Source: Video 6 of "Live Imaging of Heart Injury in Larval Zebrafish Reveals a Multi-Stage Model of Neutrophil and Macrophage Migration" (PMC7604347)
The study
The authors injure zebrafish larvae at 3 days post fertilization, either by laser at the tip of the heart ventricle or by cutting the tail fin, and image the innate immune cells live to learn where they come from and how they travel.

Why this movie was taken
It looks at the caudal hematopoietic tissue (CHT), the main store of immune cells in the trunk, and the neighbouring caudal vein, in a tail-transected Tg(mpx:GFP;mpeg1:mCherry) larva at 6 hours post injury (hpi). Only the green channel is labelled and visible in the frames supplied: mpx:GFP marks neutrophils. The macrophage marker (mpeg1:mCherry) is not visible in them. It is an epifluorescence video, a single panel, with a printed clock in seconds. The file appears to contain successive titled segments, and the clock reads 0.00 s again in the last frame supplied. White arrows and titles are the authors' annotations. Frame interval, scale and orientation are not stated.

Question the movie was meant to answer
How do neutrophils in the CHT region behave at 6 hpi, and how do they move, if at all, in relation to the caudal vein?

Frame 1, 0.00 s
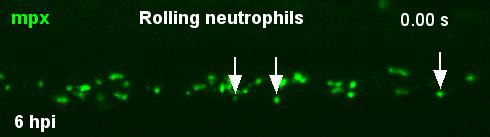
The caudal hematopoietic tissue is the larva's trunk depot of neutrophils, a niche of stroma and venous plexus lying along the caudal vein. Here mpx:GFP labels the neutrophils; vessel walls, red cells and macrophages are unseen. In other zebrafish work, Cxcl12-Cxcr4 signalling retains neutrophils in this niche, and injury-induced signals such as Cxcl8 acting through Cxcr2 favour their release. A released cell can crawl through tissue or enter the vein, where blood normally flows back toward the heart, so venous travel would initially carry it away from a tail wound. Rolling is an intermediate state: in vertebrate venules, short-lived selectin bonds form and break under shear, slowing a cell along the endothelium well below the speed of free flow.

At 6 hours after tail transection, the depot still holds many neutrophils, clustered in a discontinuous band along the tissue. Several look elongated, which could mean crawling or confinement between stromal and endothelial cells, or simply touching neighbours. The three cells the authors mark as rolling are small and compact, and lie toward one edge of the band, probably at or in the caudal vein. A single frame cannot show rolling; the test is whether these cells advance over seconds while their neighbours stay put.

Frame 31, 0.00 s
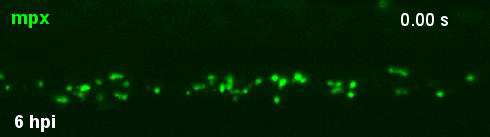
No biological time has passed: the clock still reads 0.00 s and every neutrophil sits where it did, so the depot's behaviour is untested and this frame serves as the starting map. With the arrows gone, a round, bright neutrophil just above the middle candidate roller comes into view; it was hidden by the annotation and has not newly arrived.

The three candidates differ in mpx:GFP signal. Two are bright and compact, while the third is much dimmer, probably because it lies deeper or out of focus, or because it carries less GFP, as a less mature neutrophil might. All three lie near the lower edge of the band or slightly apart from their neighbours, which fits a position in or against the caudal vein, but the vessel wall is unlabelled. Whether they are held by adhesion, crawling or carried by flow remains open.

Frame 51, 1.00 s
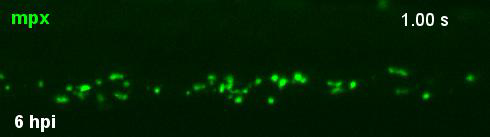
Four neutrophils now travel along the lower edge of the depot, all in the same direction, while the rest of the band stays put. This shows motion along a shared path, most simply the caudal vein with blood flow driving it. The three cells the authors mark are the slow ones: in this second the middle and the faint one each advance a little under one cell diameter, and the rearmost about two. In other work larval neutrophils crawl at about 6 µm per minute (PMC8453019), more than a minute per cell length, so all three move far too fast for crawling. Such slow, downstream creep fits rolling on short-lived adhesive bonds.

A fourth, unmarked neutrophil barely moves for 0.1 s, then covers roughly 17 diameters, overtaking the middle cell and nearly reaching the faint one. It probably lost its wall contacts and was swept by flow. Its speed falls by about half at 0.4-0.5 s and rises again, as brief re-contacts or pulsing flow would produce; its stretched outline mid-run is at least partly motion blur. Different speeds on the same path argue for differing adhesion, though position within the flow could contribute. Normal venous flow would carry them heartward.

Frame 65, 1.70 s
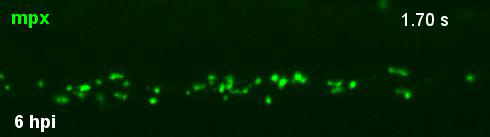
The neutrophil that had broken into fast travel is now caught again, which fits renewed adhesion to the venous wall. It sweeps about 12 diameters downstream, mostly before 1.5 s and at up to about 30 diameters per second, then brakes near a stationary neutrophil to roughly 4 diameters per second. Because it keeps creeping instead of stopping, new short-lived bonds are probably forming and breaking under flow: rolling rather than firm arrest. Its outline is stretched during the run and round once slow, supporting motion blur over active shape change.

Now furthest downstream, it leads the other movers. The middle roller stays slowest, gaining only about half a diameter, and the faint one gains well under one, while the trailing one gains about three, starting faster and slowing toward the end. Two cells slowing together could also reflect a dip in blood flow, but such different speeds along one path suggest differing wall contact or distance from the wall. The rest of the depot holds its position, so over this interval only these four cells are mobile and none visibly leaves the vein path.

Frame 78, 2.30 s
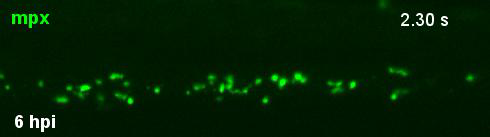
The neutrophil recaptured earlier keeps rolling instead of arresting, covering about three and a half cell diameters in 0.6 s. It slows to a third or less of its starting speed by 2.1 s, then speeds up and draws level with a stationary, elongated neutrophil. This uneven advance is expected if adhesive bonds form and break under flow. The trailing roller gains about two diameters and the middle, slowest one under half.

The two faster cells slow and quicken at about the same times despite being far apart, so fluctuating blood flow could add to any bond-driven irregularity, although one shared dip in 0.6 s may be coincidence. Their persistent speed differences still suggest unequal adhesion or position in the flow.

The faint marked neutrophil under the central cluster creeps the same way, about one diameter, while dimming, perhaps by leaving focus. Other depot neutrophils stay put, as expected for retained or firmly held cells.

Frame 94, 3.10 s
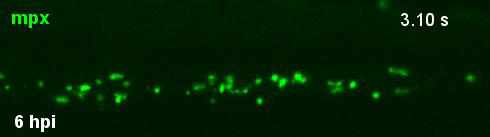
Four neutrophils keep rolling along the presumed vein wall, and the speeds of the three bright ones now diverge in a way that blood flow alone does not easily explain. The leading cell slows to less than half its earlier rate, gaining about two cell diameters in 0.8 s, most quickly at the start. The middle cell, until now the slowest, quickens and gains about one, while the trailing one gains nearly three, unevenly. A shared drop in flow should slow them all, so local adhesion probably matters too: bonds may be loosening on the middle cell as the leader grips more tightly.

The leader slows while overlapping a stationary, elongated neutrophil. Contact could hinder it, but the two may simply lie at different depths. The trailing cell clears its own elongated neighbour and stays round, without the spreading expected of a crawling cell.

The faint neutrophil beneath the central cluster advances about another diameter, mostly late, as a slow roller would. The rest of the depot stays put.

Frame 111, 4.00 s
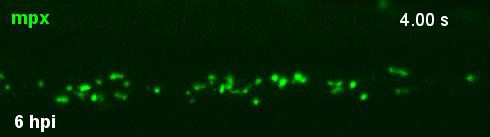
The faint neutrophil now rolls much faster: in 0.9 s it advances about three cell diameters along the presumed venous wall, in the same direction as the other three. The leader regains speed as it clears the elongated neutrophil, also covering about three and a half diameters, fastest at 3.3-3.5 s. It then passes a dim, stationary neutrophil with only modest slowing and stays compact, so the two probably lie at different depths.

The trailing cell creeps until 3.7 s, then gains over one diameter in 0.3 s, about two in all. The middle cell falls back to half a diameter, so its earlier quickening was transient. The leader surges just when the trailing cell is nearly still, and the faint cell is quick in both phases, so no single flow pulse visibly moves all four. Blood drag probably supplies the force, while wall bonds that form and break, or local flow, decide which cell advances when.

The remaining depot neutrophils stay in place, as retained or firmly attached cells would.

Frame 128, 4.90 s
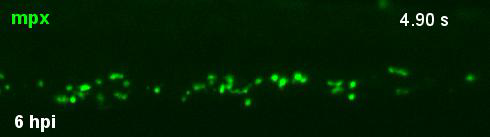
All four neutrophils keep rolling in the same direction along the presumed venous wall, now with a steadier balance between blood drag and adhesion. The leader covers just over three cell diameters in 0.9 s, fastest at the start, and reaches the edge of a stationary, elongated neutrophil. Along the way it appears to merge with a dim, irregular neutrophil, then emerges compact, so the apparent elongation was overlap, probably between cells at different depths. The trailing cell gains about two diameters at a nearly even pace.

The middle cell quickens again to just over one diameter, fastest at 4.1-4.3 s, whereas the faint one drops back to little more than one, creeping under half a diameter until 4.5 s and making the rest afterwards. That staggered timing again argues against one flow pulse pacing every cell and favours bonds releasing independently on each, though local flow differences remain possible. None arrests or visibly leaves the path, and the other depot neutrophils stay put.

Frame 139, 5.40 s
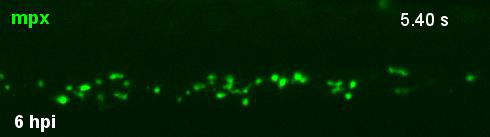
A neutrophil in the central cluster now appears to come loose and join the vein path. It holds its place until about 5.1 s, then tilts and stretches from about 1.5 to over 2 times as long as wide, a thinner end still pointing into the cluster, as a cell tethered at one end and pulled at the other would. By 5.4 s it has shifted about one cell diameter toward the rollers' track, mostly after 5.3 s, and lies elongated along that track. That is far too fast for crawling, so flow is probably pulling it from its attachment or along a plexus branch into the vein. It could still be a cell already inside a vessel, and the unlabelled walls leave true release from the niche unproven.

The leader creeps until 5.1 s, then quickens to roughly four or five diameters per second as it merges with the stationary, elongated neutrophil. Speeding up there argues against obstruction and supports different depths. The faint roller advances about two-thirds of a diameter, while the middle and trailing cells gain half or less. Acceleration of the leader alone again points to cell-specific adhesion or local flow.

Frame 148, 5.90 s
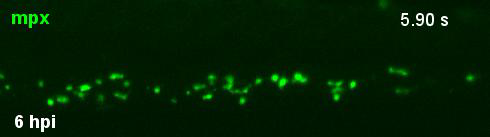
The neutrophil that came loose from the central cluster now turns end over end as it travels, the most literal sign of rolling so far. Its narrower end swings from upstream, through the side facing away from the depot, to downstream, roughly half a turn in 0.5 s. The cell advances about two diameters, fastest after 5.8 s. That direction of turning is expected if its depot-side surface is held back by the wall while faster blood pushes the opposite side. Shear alone could also tumble an elongated cell near a wall. The narrower end may be a uropod or membrane tether, but this resolution cannot tell.

The leader emerges compact from its overlap, leaving the elongated neutrophil unmoved, which again favours different depths. It gains nearly two diameters at a fairly even pace. The trailing roller gains about two, mostly at 5.6-5.8 s, the faint one about one while dimming, and the middle one only half. Five neutrophils thus share one direction with unequal wall contact, while the rest of the depot stays put.

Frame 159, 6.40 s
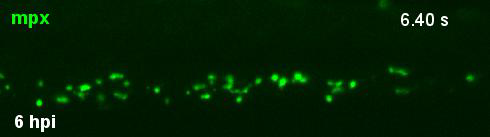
The neutrophil that tumbled out of the central cluster is now held back, which fits renewed wall bonds after its brief run. Having covered about two cell diameters in the last half second, it gains less than half of one here, stays elongated along the track and shows no clear further turn. An elongated cell lying along the wall could form more contacts, but half a second cannot separate firm arrest from a long pause in rolling, and a stromal or branch-point snag would look similar.

Flow has not stopped, because the other four keep moving. The leader, compact and clear of its elongated neighbour, gains nearly two diameters, fastest at 6.2-6.3 s. The faint roller gains just over one, mostly between 6.1 and 6.3 s, and the trailing one just over one, while the middle one again manages only about half. Stalling of one cell alone again points to cell-specific adhesion or local flow. The rest of the depot stays put.

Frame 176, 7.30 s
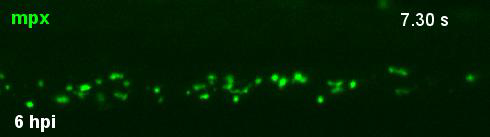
The neutrophil that tumbled out of the central cluster stays held, moving only a fraction of a cell diameter in 0.9 s, while four others roll on in the same flow. Its stall now exceeds a second, and it keeps its elongated shape along the track throughout, making stable adhesion or a mechanical snag more likely than a brief rolling pause, though true integrin-dependent arrest cannot be shown here.

The four rollers move more slowly overall than in the previous interval. The leader and trailing cell each gain roughly one and a half diameters, the faint one about one, and the middle one under half. The trailing and faint cells nearly pause around 6.8-6.9 s, when the leader also eases slightly, so a brief dip in flow could add to cell-specific adhesion. The leader is so nearly round that its own turning cannot be followed; unlike the elongated cell, it shows its rolling only as slow travel. The rest of the depot stays put.

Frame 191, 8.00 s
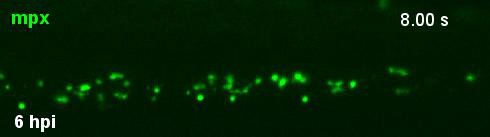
The neutrophil that stalled after tumbling out of the central cluster resumes rolling, so its hold was reversible and my leaning toward stable adhesion or a snag looks too strong. It barely moves until about 7.4 s, changes from elongated to round by 7.5 s, then creeps about half a cell diameter. The rounding could be the cell tipping its long axis toward the viewer as it pivots, or retracting an elongated contact with the wall. Either would probably reduce its grip and let flow move it, but the order alone cannot prove this.

The trailing roller is fastest, gaining over two diameters: it slows at 7.5-7.7 s, then surges until 7.9 s. The middle cell makes most of its half-diameter gain in that same surge, which fits a flow pulse acting on unequally attached cells. The leader and faint cell each gain about one diameter more evenly. All five now move the same way, while the rest of the depot stays put.

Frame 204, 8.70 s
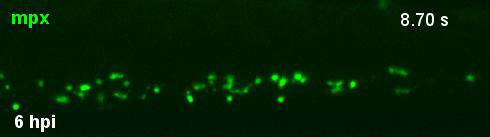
The neutrophil that came out of the central cluster is fully rolling again and then appears to be braked a second time, so its grip seems to come and go. It advances about one and a half cell diameters, more than half of that by 8.2 s, then slows as its outline becomes elongated and tilted beside a small, stationary neutrophil. Slowing as it lengthens repeats its earlier stall and fits a stretched cell gaining wall contact, though touching or overlapping that neighbour could also explain the shape.

The trailing roller is now much the fastest, gaining about four diameters. Nearly half of that comes at 8.3-8.5 s, after which it slows and remains compact, as expected if bonds briefly release and re-form under flow. The middle cell gains only about half a diameter and the leader about one without matching that surge, favouring cell-specific adhesion or local flow over a shared pulse. The faint cell gains about one and a half. The other depot neutrophils remain in place.

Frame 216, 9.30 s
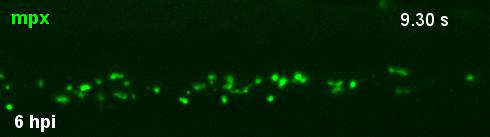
The five rolling neutrophils now move at more similar speeds, which suggests that blood drag is setting the pace while no single cell is strongly held or released. The trailing cell falls back from its surge to about one and a half cell diameters in 0.6 s, as does the faint one. The middle cell roughly doubles its usual step to just under one, and the leader gains about one. The trailing and faint cells are fastest within 0.1 s of each other, around 8.9-9.0 s, when the others quicken only slightly, so a modest flow pulse is possible.

The neutrophil from the central cluster gains about one diameter, leaving its small, stationary neighbour behind. Between 8.7 and 9.0 s its long axis swings back by about 50 degrees, the depot-facing end moving downstream and away from the depot. That is opposite to its earlier tumble, so it is not turning steadily like a wheel along a wall; perhaps the depot-facing end lost its hold on the wall or neighbour, or the cell changed shape. It stays elongated once clear, so overlap alone did not create that shape, and its steady advance weakens my link between elongation and braking. The rest of the depot stays put.

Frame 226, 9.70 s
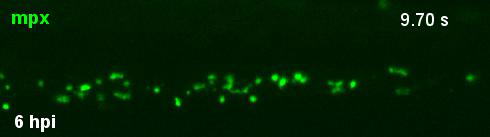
The neutrophil that came out of the central cluster turns again as it travels, now in the rolling sense. Over 0.4 s its long axis swings about 60 degrees, from oblique to nearly across the track, while it advances about one cell diameter. Its upstream end moves toward the side facing away from the depot, as in its first tumble and as expected if the wall holds back the depot-facing surface while faster blood pushes the other. Having just swung the opposite way, however, it is rocking as well as rolling, and shear without adhesion could still turn an elongated cell near a wall.

The trailing roller gains nearly three diameters and accelerates, covering more than one in the final 0.1 s, probably as wall bonds give way or local flow rises. The middle cell gains only about a third of a diameter and the leader about half, without a matching surge, so the speeds diverge again after their brief convergence. The faint roller gains about two-thirds and begins to overlap a stationary, elongated neutrophil. The rest of the depot stays put.

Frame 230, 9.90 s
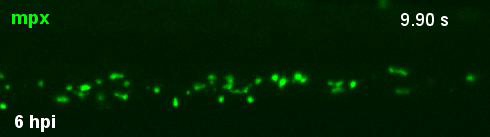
The trailing neutrophil is caught again right after its surge, the release-and-recapture cycle expected of rolling on short-lived wall bonds. It travels about a third of a cell diameter in the first 0.1 s, then almost stops, staying compact. Blood flow has not failed: the leader and the faint roller each continue fairly evenly for about half a diameter over the same 0.2 s. The middle cell also slows to a barely measurable creep, so a small dip in flow may contribute, but unequal grip or local flow is still needed to explain the differences.

The neutrophil from the central cluster completes its swing to lie across the track while advancing about a third of a diameter. That continues the previous turn in the same sense, although shear alone could still cause it. The faint roller slides along the stationary, elongated neutrophil without displacing it, probably at another depth. The remaining depot neutrophils stay put.

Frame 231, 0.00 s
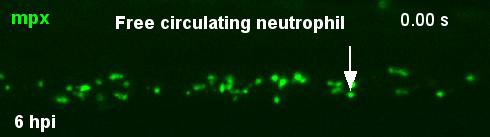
The same recording starts again here under a new label, so this frame adds no new biological time. Every neutrophil, mobile or resident, sits where it did at the first 0.00 s, and the bright cell in the central cluster is the one that pulled away at 5.1-5.4 s in the first showing. The differences from 9.90 s are a return to the start, not movement or a different mobile pool.

The cell marked as freely circulating is the one that had become the leader. Free circulation means blood carries a cell without wall bonds holding it back. Its run of about 1.4 s, peaking near 30 cell diameters per second with a blurred outline, fits that label, since the rollers average three or fewer; but it started almost still and ended rolling, so the free state was brief. In other work red cells in the vein reach roughly 0.9-1.4 mm per second at this age (PMC9251365). If a neutrophil is about 10 µm across, this run reached only about a third of that, perhaps because the cell travelled near the wall or in a slower channel; the scale is unstated, so this is a guess.

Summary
The caudal hematopoietic tissue holds most of its neutrophils in place while five travel along what the authors identify as the caudal vein, balancing blood drag against wall adhesion.

The file shows one recording of about 10 seconds three times, each time with a different label: rolling, free circulation and egress from the tissue. The three labelled rollers are the trailing, faint and middle cells; they move throughout in the same direction, averaging roughly three, under two and under one cell diameter per second. The labelled free-circulating cell is the leader: it broke away within the first second, covered roughly 17 diameters by 1.00 s, and slowed to rolling by 1.70 s. The labelled egressing cell stretched and left the central cluster at 5.1-5.4 s, tumbled by 5.9 s, stalled until about 7.4 s, then moved on, turning first one way and then the other. The resident neutrophils stayed put through 9.90 s.

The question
The movie answers it partly. Over 10 seconds, most neutrophils stay put, four roll or are swept along from the start, and a fifth joins them, all in one direction. The 0.00, 2.30, 5.90 and 8.70 s frames show the rolling; 0.00-1.70 s shows the fast run and recapture; 5.10-5.90 s shows the cell leaving the cluster. Speeds far beyond crawling and the shared track make blood-driven movement very likely, but the wall is unlabelled here. Normal venous flow would carry these cells heartward, away from the tail wound; orientation is unstated. Ten seconds cannot show whether the still cells crawl slowly. Rolling cannot be attributed to the wound: no uninjured larva is shown at this speed, and the study's whole-larva movie, with frames about a minute apart, is too slow to reveal rolling.

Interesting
First, the freely carried neutrophil became a roller within two seconds. This could mean the local endothelium captures circulating cells, perhaps returning them to the depot. The slowing is clear; adhesion as its cause is likely. Zebrafish express P- and E-selectin and PSGL-1, but which molecules recruit their neutrophils is little known (PMC8453019). Imaging labelled endothelium and blood flow while blocking selectins or their ligands would test it.

Second, a neutrophil left the central cluster abruptly, stretching first as if tethered, then tumbled, stalled and moved again. The authors call it egress. It could instead be detachment of a cell already inside the vessel. The displacement is certain; release from the niche is plausible but unproven. Photoconverting depot neutrophils in vessel-labelled larvae, with and without wounding or Cxcr2 inhibition, would distinguish these.

Third, rollers kept unequal average speeds, and after the leader's recapture the surges of the four steady movers showed no clear common timing. Cells may differ in adhesion molecules or maturity, though local flow could also explain it; I am moderately confident that flow pulses alone cannot. Tracking many cells alongside red-cell velocity, heartbeat and a maturity reporter would separate these causes.

